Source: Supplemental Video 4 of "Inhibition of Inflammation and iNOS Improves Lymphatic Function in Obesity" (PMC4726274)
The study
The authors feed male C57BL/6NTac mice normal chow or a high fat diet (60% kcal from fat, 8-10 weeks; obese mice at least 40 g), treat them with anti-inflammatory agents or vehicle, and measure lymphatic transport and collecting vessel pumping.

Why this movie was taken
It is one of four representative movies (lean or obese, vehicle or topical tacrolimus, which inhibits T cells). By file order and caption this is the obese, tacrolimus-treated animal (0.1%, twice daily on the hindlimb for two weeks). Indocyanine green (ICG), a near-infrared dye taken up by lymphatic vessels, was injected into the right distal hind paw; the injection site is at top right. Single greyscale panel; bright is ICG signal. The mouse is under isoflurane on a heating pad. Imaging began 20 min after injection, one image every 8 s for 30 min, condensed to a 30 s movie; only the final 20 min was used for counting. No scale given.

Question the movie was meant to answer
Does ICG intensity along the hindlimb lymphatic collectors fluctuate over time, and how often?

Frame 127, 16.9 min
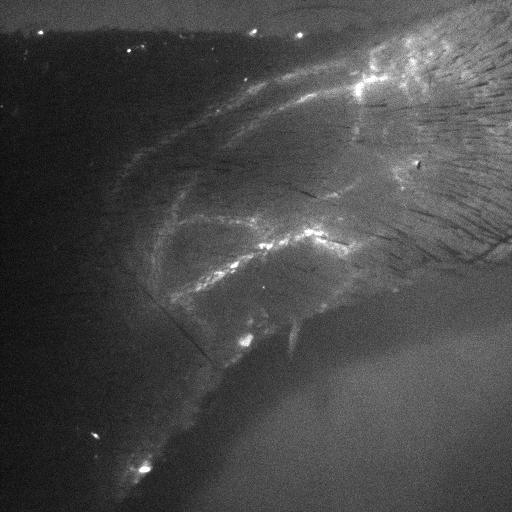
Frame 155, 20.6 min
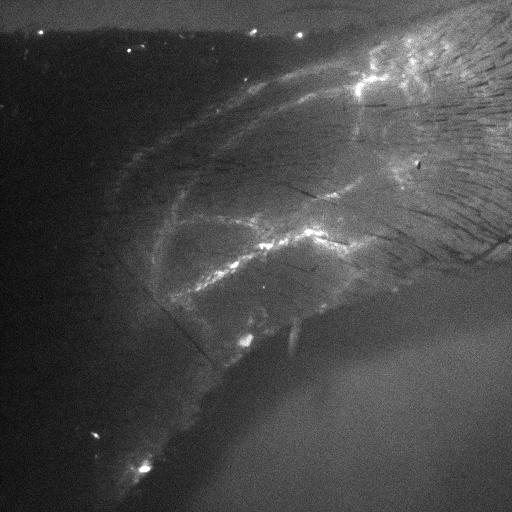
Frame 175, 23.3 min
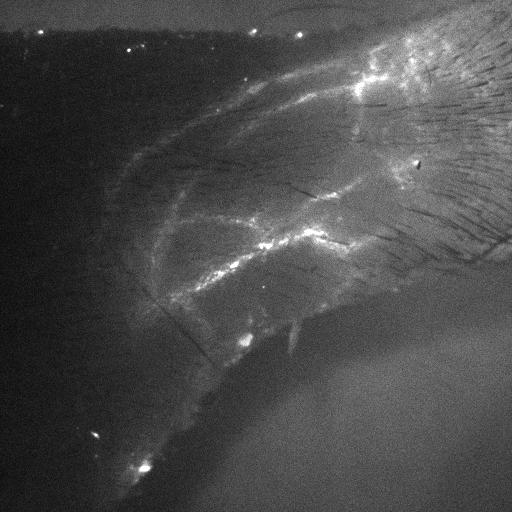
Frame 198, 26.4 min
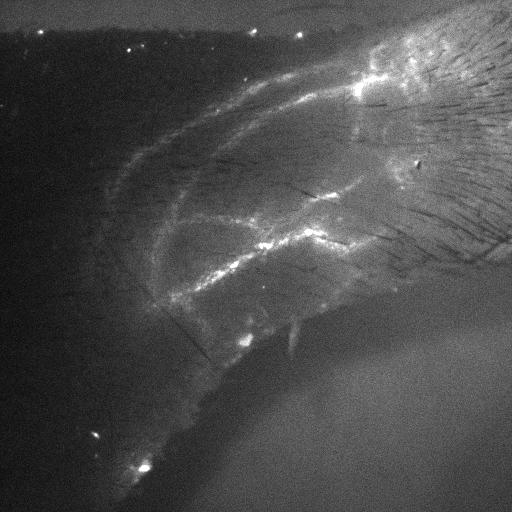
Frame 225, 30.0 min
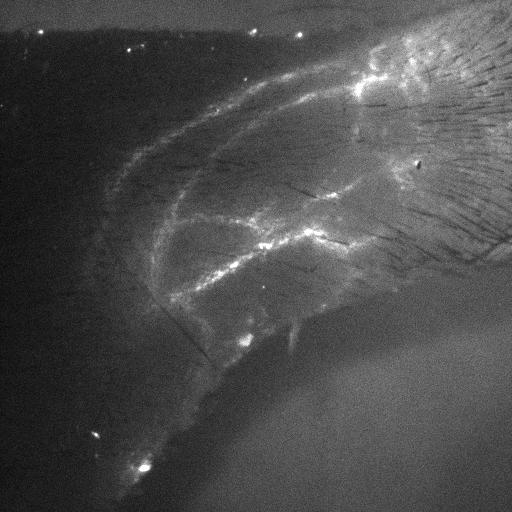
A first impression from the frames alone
A collector that emptied deeply for 11 minutes stays full and keeps brightening after one last stroke. Seen: after repeated deep emptyings from 5.9 to 17.0 min, the segment refills by about 17.4 min and shows no further emptying to 30.0 min. Its separate beads merge into a thicker, brighter, nearly continuous line. Established: stretch and filling pressure normally speed lymphatic muscle pacemaking, so a loaded vessel would be expected to beat more. Inference: it may have changed from a phasic pump to a passive conduit, been over-distended, met a raised outflow resistance, or kept beating with strokes too shallow or brief for 8 s sampling. The arching collectors become more active in the same period, so a limb-wide effect of anaesthesia or temperature is a poor explanation.

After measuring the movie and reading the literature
A lymph vessel stops emptying and stays full
In the leg of one obese, tacrolimus-treated mouse, a lymph vessel that had been emptying itself about every 50 seconds stopped doing so and stayed full for the last 13 minutes, while the tissue beyond it began, about two minutes later, to brighten each time a feeder vessel upstream emptied.

What cannot be tested here comes first: why the vessel stopped, whether dye passed through it while still, and its pressure. The claim rests on one stop, in one vessel of one mouse; none of five other movies opened shows the same stop with bright refilling, and the coupling described below was not tested in them.

The stop itself is secure. One stretch of collector emptied deeply 15 times, 14 of them between frames 45 and 128 at about 51 s intervals, and not once in the following 776 s. In unsaturated pixels the fractional fluctuation falls from 0.30 to 0.03, and all six stretches of the vessel agree. Injected strokes of 15% lasting 3 s would almost always have been seen; shallower or briefer beats remain possible.

The description needs correcting. The vessel brightens 19-36% but is not measurably thicker, so more dye may explain much of it. Filling upstream began before the stop. The segment had been silent once before, for 5 min, and long pauses also occur in the obese control and obese 1400W movies. The authors discard the first 10 min because handling stimulates contraction. A pause alone is ordinary.

What happened beyond the vessel is less ordinary. While it beat, 10 of 12 strokes had a distal brightening within one frame. From frame 151 the patch instead rose at 10 of 10 emptyings of a feeder upstream (r -0.82 against -0.06 earlier). The boxes were chosen from maps, so this is exploratory.

Several results speak against a simple story. Feeder dips at 134 and 137 produced no distal rise, and the patch was dim until about 141, so visible pulsed through-flow followed the stop and did not cause it. The last stroke was accompanied by a distal fall and a one-frame rise in the upstream feeder, hinting at backward ejection and raised outflow resistance. Feeder and patch were moderately coupled in the first 30 frames too (-0.49). During later transfers the collector rose only 1-2%, above chance in one of six stretches.

I still favour a full, passive conduit fed from upstream (about 50%), perhaps after a transient outflow obstruction; obstruction alone and waning of handling-induced pumping are serious rivals. Pump-conduit behaviour and flow inhibition are known in isolated vessels, so this is a new case of a known kind. The paper counts peaks and plots a vessel that kept pulsing; this collector would have added almost no deep strokes after frame 128. Faster imaging with a brief outflow-pressure change would decide.

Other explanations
1. Raised outflow resistance or back-loading (about 22%; raised on re-checking). For: filling begins before the stop; distal patch dims about 119-141 (distal minus dark 48.3 to 42.1); stroke 128 is followed by a fall in the patch and a one-frame rise in f2, as retrograde ejection would give. Against: later distal pulses are at least as large as earlier ones (+7.6, n=8, against +6.0, n=11); no widening. A transient obstruction followed by conduit flow would combine this with the best account.
2. Ordinary waning of handling-induced pumping (about 20% as sole cause). For: the authors discard the first 10 min because positioning augments contraction; strokes resumed at 45 just after a light step; an earlier 5-min silence; long pauses in S3 (91 frames; another vessel with no stroke until 159) and S8 (109 frames). Against: strokes were still deep at 105-128; does not predict filling or the later coupling.
3. Strokes continue but shallow or brief (about 5%). <=10% depth not excluded; same-size strokes are. Weak residual spectral power near 3 frames left uninterpreted.
4. Saturation, drift, display or light (about 3%). Unsaturated pixels, registration and background subtraction agree; post-stop motion |r| <=0.13 with f2 and patch.
5. More dye rather than more volume (compatible with all): likely contributes, since feeder dye rises and width does not. Distension, hence a 'loaded' vessel, is not established.
6. f2 reaches the patch by a deeper or parallel route (about 25% within the best account): no such path in the event maps, but not excluded.
7. Limb-wide anaesthesia or temperature: poor; inner arch and both feeders keep fluctuating or grow.

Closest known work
Nearest: PMC6456495 (passages opened), rat thoracic duct: high shear can stop contraction altogether, described as a pump-conduit threshold; cites Quick et al. 2007. Same: a contracting vessel becomes a silent conduit. Differs: isolated vessel, imposed flow.
PMC7763507 (passages opened), review: flow-induced inhibition (Gashev 2002, 2004), vessels that stop and behave as conduits when upstream pressure suffices. Same state, isolated rat vessels.
PMC3744037 (passages opened): NIR-ICG rat tail, two collectors, packet frequency tapers to steady state. Same: activity changes with time and differs between parallel vessels; no stop with onward pulses in the passages read.
PMC12714131 (passages opened): mouse lymphatic pressures; mesenteric net transport without contractions needs a favourable gradient; no spontaneous switch in the passages read.
PMC3979858 (passages opened): HFD lowers collector contraction frequency by NIR; no switch in the passages read.
Left as new: a spontaneous stop in an intact leg, with pulses beyond the still stretch then timed by an upstream feeder (one event). Gashev 2002 and Quick 2007 did not appear in searches and were not opened; PMC5935665 abstract only.

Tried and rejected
Saturation as the cause (unsaturated pixels agree). Same-size strokes hidden by 8 s sampling (injection test). Motion and light steps as source of the later coupling (regressed out, r unchanged). Widening of the vessel (FWHM does not support it). Arch driving the distal patch (inconsistent correlations). Second feeder driving the patch (r -0.03, inside null). Repeat in S7 (motion) and precise comparison in S8 (saturation early, light steps at 176-194) given up. Not done: coupling test in other movies; event count for the second feeder and loop; independent boxes for the coupling; numerical matching of Fig. 4e to a vessel.

